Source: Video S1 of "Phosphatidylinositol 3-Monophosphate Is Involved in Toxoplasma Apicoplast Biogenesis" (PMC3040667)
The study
The authors ask where PI3P is found in the tachyzoite stage of this intracellular parasite and what it does there, using fluorescent proteins that bind the lipid.

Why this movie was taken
It follows the PI3P probe in living parasites over time. Tachyzoites were transiently transfected with GFP-2xFYVE (GFP fused to two copies of the PI3P-binding FYVE domain of mammalian Hrs), made constitutively, and grow in a vacuole inside a host cell (human foreskin fibroblasts, according to the text). Tachyzoites multiply by endodyogeny: two daughters are assembled inside each mother cell, and a small residual body can be left in the vacuole. Left panel: transmitted light (looks like phase contrast). Right panel: GFP fluorescence in greyscale, same field; bright means more probe. Filming began 18 h after transfection, one image every 15 min; the printed clock (h:mn) runs from 00:00 to 10:00. 100x objective; no scale bar.

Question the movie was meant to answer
Where is the probe signal in the parasites, and does its distribution change over time as they divide?

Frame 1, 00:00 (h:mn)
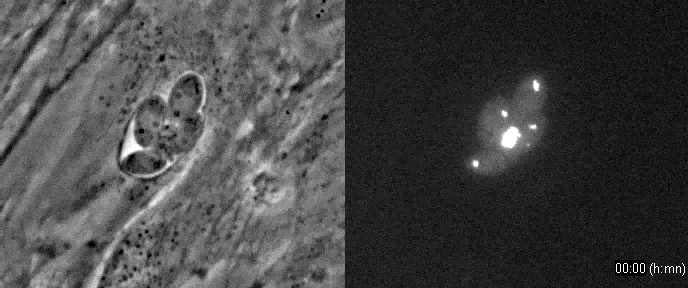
Four *Toxoplasma* tachyzoites share one parasitophorous vacuole inside a fibroblast, most likely the progeny of one invader after two rounds of endodyogeny. In this mode of division two daughters form inside the mother, and each must inherit a nucleus, a Golgi, a mitochondrion and the single apicoplast, a non-photosynthetic plastid bounded by four membranes. PI3P is made by a PI 3-kinase on the cytosolic face of membranes; in other eukaryotes it marks endosomes and recruits FYVE-domain proteins for trafficking. GFP-2xFYVE therefore concentrates where PI3P is exposed, while unbound probe stays diffuse.

All four parasites express the probe, seen as a weak cytosolic haze, and each holds one compact bright spot, clearly toward the outer end in the two parasites at the ends of the vacuole. One spot per cell suggests a single-copy structure or a tight vesicle cluster, probably at or near the apicoplast, but no marker here identifies it. The largest, saturated signal sits where the parasites converge, over granular material in transmitted light; this is probably probe-laden membrane left in a residual body, although a mass within an overlapping parasite cannot be excluded. No daughters are resolved yet, so the test is whether the spots split, spread or are inherited as the parasites divide.

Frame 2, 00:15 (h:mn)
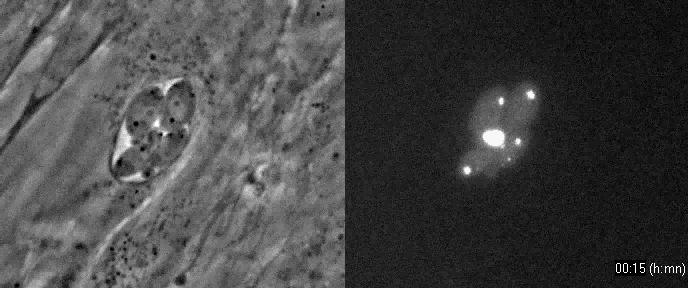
The tachyzoites have shifted against one another inside the vacuole, opening new lumen gaps between them in transmitted light, but none has visibly begun dividing. Each parasite keeps a single compact bright PI3P-probe spot through this rearrangement. In the parasite beside the one at the upper end of the vacuole, the spot now lies closer to the outer end. That could be the organelle moving or the cell tilting, and 15-minute sampling cannot separate the two. Persistence of the spots fits a stable compartment, probably the apicoplast region, better than short-lived endosomes, though one interval is weak evidence. A much dimmer punctum persists below the main spot of one parasite, perhaps a small PI3P-bearing vesicle.

The large saturated mass has moved relative to the spots and become a smoother oval, still intact. It therefore behaves as a movable body or one that changes orientation, compatible with a residual body but also with an inclusion inside a parasite that has turned.

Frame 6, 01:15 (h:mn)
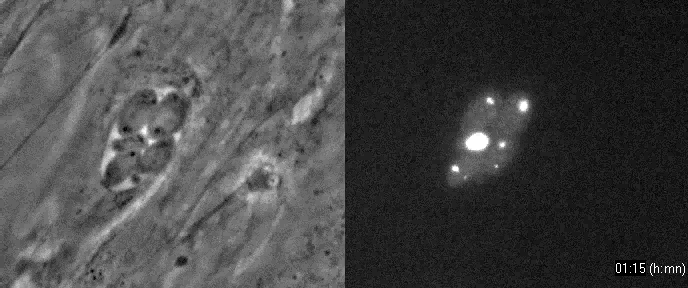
The parasites are still between divisions, or too early in endodyogeny for it to show: over this hour no daughters are resolved, and each tachyzoite keeps one main PI3P-positive spot. Their bodies shift and look rounder and better separated in transmitted light. The right-hand parasite of the lower pair briefly shows a two-lobed spot at 00:30, elongated at 00:45 but compact again by 01:00. This was therefore not a completed split; a structure turning, or vesicles clustering against it, would explain it. The spot in the parasite at the upper end looks somewhat larger by 01:15, which could mean more PI3P-bearing membrane or just a change in focus.

The dim punctum below the main spot lasts the whole hour, and a fainter one near the lower left parasite's main spot is found in every frame from 00:45, while others between the two lower parasites come and go. A stable main compartment with a few small PI3P-bearing vesicles, some lasting and some transient, would fit. The large mass only tilts, neither dispersing nor visibly feeding the spots, so it behaves like a separate, long-lived deposit.

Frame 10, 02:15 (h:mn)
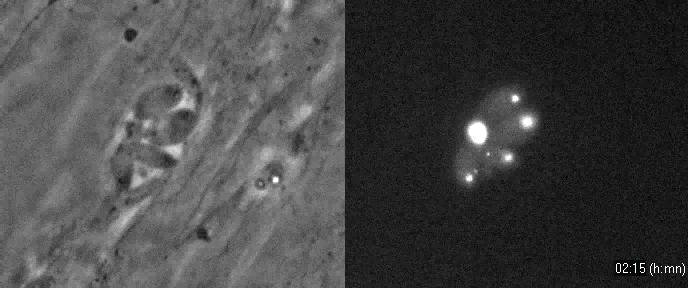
The tachyzoites are turning and sliding within their vacuole while their PI3P compartments stay in place inside each cell; none is resolvably dividing yet. The rearrangement comes in two steps. By 01:45 the lower left parasite has swung upright, opening lumen between itself and its neighbour. Between 02:00 and 02:15 the other lower parasite swings crosswise, its main spot toward its outer end, and the upper pair turns as well. In the crosswise parasite the spot and its dim punctum rotate together by about 50° with little change in separation, so the whole cell probably pivoted rather than the compartment migrating. The cause could be parasite motility or passive forces from the vacuole and host.

In the lower left parasite, the faint punctum seen since 00:45 stays close beside the main spot until 02:15, so it lasts longer than the transient puncta between the two cells. It may be a vesicle or an extension of the compartment, but is too unequal to suggest fission. The broader halos at 02:15 probably reflect defocus, not PI3P gain. The large mass shifts independently of the spots but stays where the pairs meet, which favours a residual body without proving it.

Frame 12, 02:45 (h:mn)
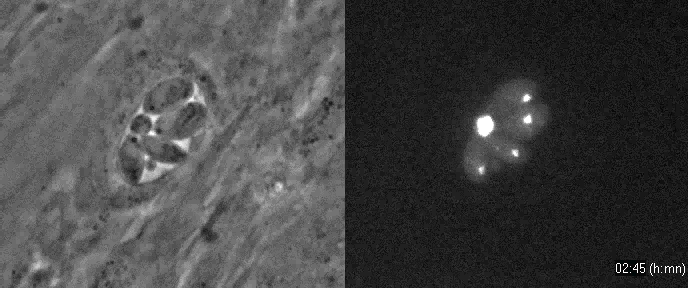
The tachyzoites still show no resolved daughters, but two of them now carry their PI3P compartment further from the outer end. In the lower left parasite the shift appears by 02:29, and in the right-hand parasite of the upper pair by 02:45, with cytosolic probe now visible beyond each spot. Organelle movement toward the cell centre would fit preparation for endodyogeny, but tilting of the cell could look the same.

The spot at the upper end is elongated at 02:29 and compact again at 02:45, so again no split. The faint punctum beside the lower left spot, which I called more durable, is no longer separate; it may have joined or aligned with the now lobed main spot. The tighter spots probably reflect better focus rather than PI3P loss.

The large mass now coincides with a small rounded body set apart from the parasites by lumen. This strengthens the residual-body reading and makes an inclusion inside one of the four parasites less likely, though a small or end-on fifth parasite remains possible.

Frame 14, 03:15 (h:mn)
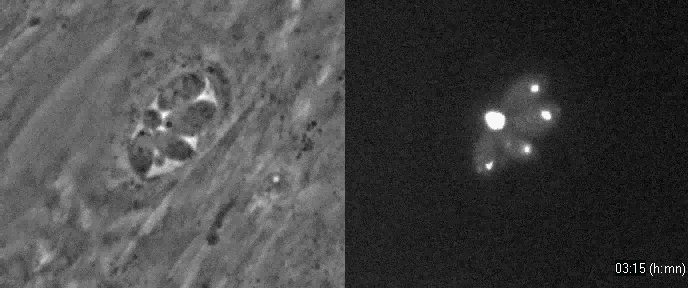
The tachyzoites are still turning within the vacuole without resolved daughters, and the inward shift of their PI3P compartments has not held. By 03:00 the spot in the right-hand parasite of the upper pair is back toward the outer end, and by 03:15 the lower left one also has less cytosolic probe beyond it. This weakens my suggestion that the organelle was moving inward before endodyogeny; cell tilting explains a reversible shift more simply.

The upper pair's right-hand spot is elongated in both new frames, while the lower left spot goes from compact at 03:00 to notched at 03:15. Either could be an early change in a dividing organelle, but similar shapes have reverted before, so rotation or attached vesicles remain as likely. The dim inner punctum in the lower right parasite blurs, then is visible again, as a persistent vesicle passing through focus would.

The large mass changes outline but stays with the small rounded body, consistent with a residual body.

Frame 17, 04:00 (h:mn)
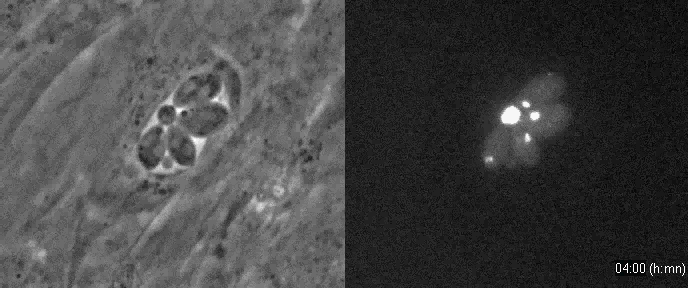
Three of the four tachyzoites have reversed the position of their PI3P compartment, from the outer end to the end facing the residual-body-like mass. The lower right parasite changes between 03:29 and 03:45, and both upper ones between 03:45 and 04:00; each spot ends at about half its former distance from the mass or less. Each crossing fits within one sampling interval, so no path is seen. The cells themselves stay where they were, and in the upper pair's right-hand parasite a dark granule remains at the inner tip before and after its spot arrives there. That argues for the compartment moving inside a stationary cell rather than the cell flipping end over end. In the lower right parasite a dim punctum lies on the outer side of the main spot at 03:45, where the main spot had been, so a flip is harder to exclude there; by 04:00 it is no longer seen.

Migration past the nucleus, or displacement by growing daughters, would fit preparation for division, and siblings in a vacuole usually divide nearly in step. The uppermost parasite has an uneven, lobed interior and a faint new punctum at its outer end by 04:00, but no daughters are resolved.

The lower left parasite keeps its spot outward, now dimmer and two-lobed. With still one main spot per parasite, this is relocation rather than multiplication. The large mass stays in the small rounded body, distinct from the arriving spots.

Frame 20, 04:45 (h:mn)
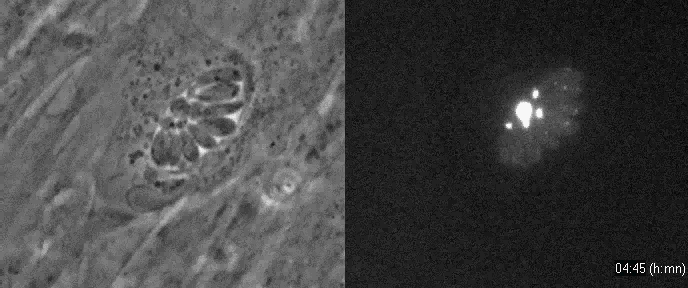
The tachyzoites have completed endodyogeny: the outer end of the uppermost mother is cleft at 04:15, slender daughters separate at 04:29, and by 04:45 about eight form a rosette around the residual-body-like mass. The lower left mother emerges nearly in step, and its PI3P spot crosses to the inner end between 04:15 and 04:29, while a dark granule in its inner part stays on the inner side, so this cell did not flip either.

The bright spots neither split nor visibly pass into the daughters. All four stay at the hub, where the mothers' basal remnants should lie, and by 04:45 the lower right one is no longer separate while the large mass has gained a tail there, suggesting fusion or close apposition. The daughters instead carry only cytosolic probe and faint puncta. By 04:15 small puncta already lie along the outer margin of the upper pair's right-hand mother, including one toward each corner, as if each forming daughter had its own; they are probably the daughters' PI3P-bearing vesicles or apicoplasts.

The spots are therefore probably probe-rich membrane left behind rather than inherited apicoplasts, and their earlier move inward fits displacement by growing daughters. In the study's companion recording with an apicoplast label, the PI3P compartment first abuts the apicoplast; the apicoplast then yields paired foci that spread outward among the daughters, while most PI3P signal, with some apicoplast label, gathers at the hub.

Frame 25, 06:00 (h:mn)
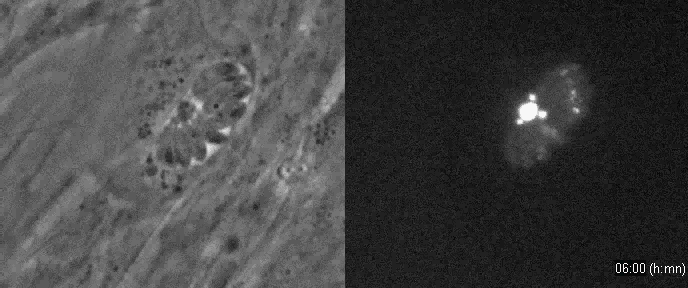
The daughter tachyzoites stay in their rosette after division and seem to be building their own PI3P compartments, while the probe-rich leftovers gather at the hub. Faint puncta in the daughters become easier to see from 04:59, and by 05:45–06:00 several form an arc toward the outer, presumably apical, ends of the upper group. In tachyzoites the apicoplast lies apical to the nucleus, and in other work this probe overlaps an apicoplast marker (PMC9624415), so PI3P on or near the apicoplast could give this pattern, though vesicles could too. The lower group stays mostly diffuse, with only a few faint puncta, one recurring toward the outer side from 05:15, so one punctum per daughter cannot be confirmed.

The mothers' bright spots draw in around the large mass, and none moves back into a daughter, which supports their being discarded. Four satellites are resolved at both 04:59 and 05:15, so the contact at 04:45 was apposition rather than fusion. From 05:30 only three remain distinct, and the mass is rounder by 06:00; the fourth may have merged or be hidden by overlap. Coalescence of successive generations' remnants could explain how the mass first formed.

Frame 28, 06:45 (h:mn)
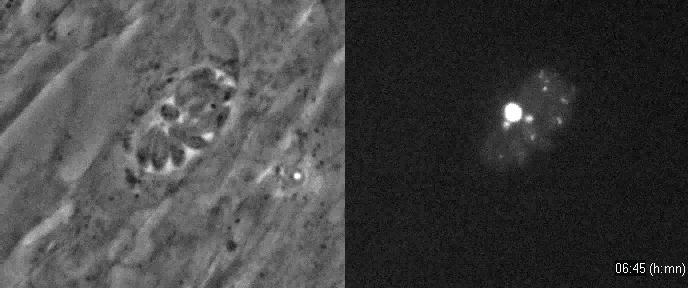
The residual body seems to be taking up the mothers' remnants one at a time, while the daughter tachyzoites maintain small PI3P compartments of their own. The upper satellite is no longer separate at 06:15, when the mass is briefly broader, and the mass is rounder again by 06:30. Fusion followed by rounding up would fit, but overlap is possible, and saturation hides any gain in probe. The other two satellites remain distinct through 06:45, so any merging is not synchronous. The mass still coincides with the small rounded body at the hub.

In the upper daughters, clustered puncta at 06:15 give way to a few well-spaced ones near the outer ends by 06:45. The lower group continues to show faint puncta, so its daughters are not simply devoid of PI3P compartments, although focus still prevents a count. Spacing close to one per daughter would suit an apicoplast-associated pool, but their changing number and position between frames fit mobile vesicles equally well. No new division is resolved.

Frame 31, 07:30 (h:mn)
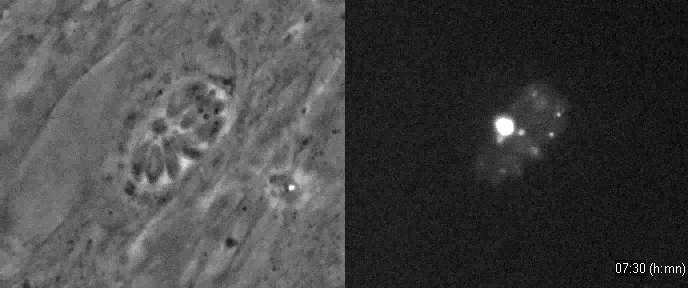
The daughter tachyzoites remain in interphase or too early in the next endodyogeny for it to show: the rosette holds and no new daughters are resolved. Their PI3P compartments stay small and mostly near the outer ends. At 07:00 five bright puncta form an arc from the top of the upper group down to the lower group's right-hand daughter, and several are still spaced along it at 07:15. By 07:30 only two are sharp and others are blurred, which is more likely daughters tilting through focus than PI3P loss. In the right-hand daughter of the lower group, the punctum lies further from the hub at 07:00 than at 06:45, is back near its earlier distance at 07:15, and is intermediate and broader at 07:30. This to-and-fro suits a mobile vesicle or a rocking cell, so the apicoplast remains only a candidate site.

At the hub, the lower remnant becomes a tapering extension of the residual-body-like mass by 07:30, while the right-hand one stays separate. This may be the next remnant starting to fuse, although close apposition has misled me before. None of this bright material visibly returns to a daughter.

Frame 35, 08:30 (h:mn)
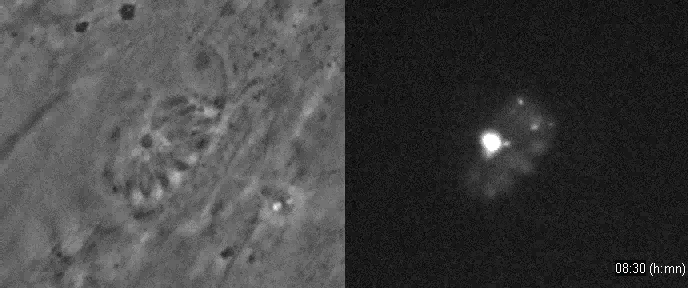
The daughter tachyzoites remain between divisions, or too early in endodyogeny for it to show. About four hours after they emerged this is unsurprising, since one tachyzoite division cycle is taken as about 7 h in other work (PMC12345243). Their rosette persists, and the vacuole makes no resolved movement of its own: it shifts only together with the surrounding cells in the field.

The upper daughters' PI3P pattern is clearest at 07:45, when four puncta line their outer ends, close to one per daughter. It then changes at each frame: two lie side by side at 08:00, and by 08:30 one is sharp at the top and another lies further inward. Apicoplasts in tilting cells or mobile vesicles could both do this. The lower daughters show mostly broad, blurred patches, so their compartments cannot be counted.

At the hub, the lower remnant looks like a taper, then a distinct lobe at 08:15, then a taper again, so the fusion I suggested at 07:30 is not established. The right-hand remnant now appears joined to the residual-body-like mass and its centre lies about a sixth closer than at 07:30, but it is still a separate peak of probe, so contact or overlap suffices.

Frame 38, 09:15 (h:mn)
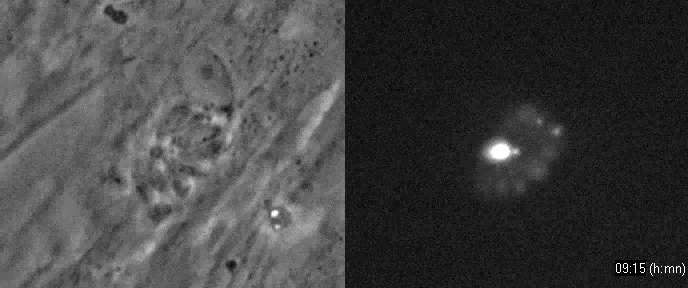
The daughter tachyzoites remain in their rosette with no new daughters resolved, each probably maintaining a small PI3P compartment toward its outer, presumably apical, end. At 08:45 four sharp puncta line the outer margin, and the series again reaches down the side toward the lower group, as it did at 07:00. By 09:00 only one is clearly sharp, and at 09:15 two are, with broad patches elsewhere along the margin. Loss of sharpness in many cells at once is better explained by focus than by PI3P turnover. The recurring peripheral arc suits an apicoplast-associated pool, although apical vesicles would look the same.

At the hub, the residual-body-like mass loses its lower taper by 09:00 and becomes a smooth oval, still so at 09:15. The lower remnant may have been absorbed, or may have swung into line with the mass. The right-hand remnant is only a shoulder of the mass at 08:45 but stands out again as a small attached bead at 09:00 and 09:15. Losing its boundary in one frame therefore does not mean it has fused. The hub's bright membrane still shows no visible return to the daughters.

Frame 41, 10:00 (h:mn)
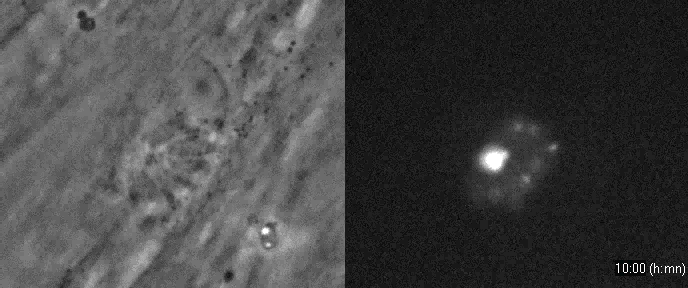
The residual body may be taking in the last separate remnant of the mothers, while the daughter tachyzoites keep their own small PI3P compartments and show no resolved new division. The right-hand remnant is a distinct bead at 09:15, sits closer to the mass at 09:30, is a small bump at 09:45 and only a blunt shoulder at 10:00. Merging would fit, but the same remnant looked like a shoulder at 08:45 and then stood out again, and both transmitted-light detail and daughter puncta are blurred at 09:45. Rotation, overlap or defocus could therefore give the same result, and saturation hides the final boundary.

In the daughters, three puncta line the upper margin at 09:30, all blur at 09:45, and by 10:00 four spaced ones are back, two clear and two still blurred. Such collective loss and recovery points to focus, with the peripheral compartments persisting, at or near apicoplasts or on apical vesicles.

Across the division, then, the mothers' brightest spots were left at the hub and the daughters carried smaller, peripheral ones. Some bright material could still be probe aggregate in these transiently overexpressing parasites, which this movie alone cannot exclude. In the companion recording, a stable line with inducibly stabilised probe also leaves its main PI3P signal at the hub, which makes a purely transient-expression artefact less likely.

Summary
Four tachyzoites, each with a weak cytosolic haze of GFP-2xFYVE and one main bright spot, share a vacuole with a larger, saturated mass, probably a residual body. Until 03:29 they shift and turn without resolved daughters, and each keeps its spot. Between 03:29 and 04:29 all four spots move from the outer end to the end facing the mass. In at least two parasites a dark granule stays on the inner side meanwhile, so the compartment moves rather than the cell flipping. Endodyogeny then becomes visible: the uppermost mother is cleft at 04:15, daughters separate at 04:29, and about eight form a rosette by 04:45. The bright spots stay at the hub, probably left in the mothers' basal remnants, while the daughters carry haze and faint puncta. From 05:45 those puncta are often seen near the daughters' outer, presumably apical, ends; they come and go largely with focus. Four remnants are still resolved at 05:15; later they cease one by one to be separate from the mass, probably by merging, although the last loses its outline at 08:45, regains it, and is a shoulder again at 10:00. No second division is resolved, as expected about 5.5 h after emergence, since one cycle is taken as about 7 h in other work (PMC12345243).

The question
The movie answers partly. Probe distribution clearly changes with division: one main spot per mother (00:00, 02:15), spots left at the hub as daughters emerge (04:15–04:45), then small peripheral puncta in daughters (07:00, 07:45, 08:45) while the hub keeps the brightest signal. The bright spots are not seen to split into daughters' spots or enter daughters. The movie does not identify the compartments. The study's companion recording, with an apicoplast label, helps: the main PI3P compartment abuts the apicoplast in mothers, then the apicoplast yields paired foci that spread outward among the daughters while most PI3P signal, with some apicoplast label, collects at the hub. So the main spot is probably beside the apicoplast rather than the whole organelle. The daughters' peripheral puncta suit apicoplasts or apical vesicles; in other work this probe overlaps an apicoplast marker (PMC9624415), but here focus prevents reliable counting. Without a non-binding probe, the brightest material could still be partly aggregate.

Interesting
1. The mothers' brightest spots are excluded from daughters. This could clear surplus membrane or aggregated probe, or leave these out of daughter assembly. I am fairly confident of the exclusion, since the companion line with stably introduced, inducibly stabilised probe does the same, but not of its cause. Test: a non-binding FYVE mutant, low stable expression, apicoplast and daughter-scaffold markers, and correlative electron microscopy.

2. The spots relocate within about an hour, beginning 30–45 min before the first visible cleft. Growing daughters may push mother contents basally, or transport may be active; whole-cell flipping is unlikely where the granules stayed put, though not excluded in the lower right parasite. Confidence is moderate. Test: image every minute in three dimensions with apical and daughter-scaffold markers, with and without actin disruption.

3. Remnants gather at the residual body over hours. It may accumulate membrane from successive divisions; in other work it links sibling parasites at their basal poles (PMC5477499) and holds maternal remnants (PMC6785269). Merging is likely for the earlier remnants and uncertain for the last. The mass's saturated area is no larger at 10:00 than at 00:00, but saturation, overlap and fading probe prevent a budget. Test: unsaturated volume imaging, and photoconversion of one remnant to see whether its probe mixes with the mass or returns to daughters.

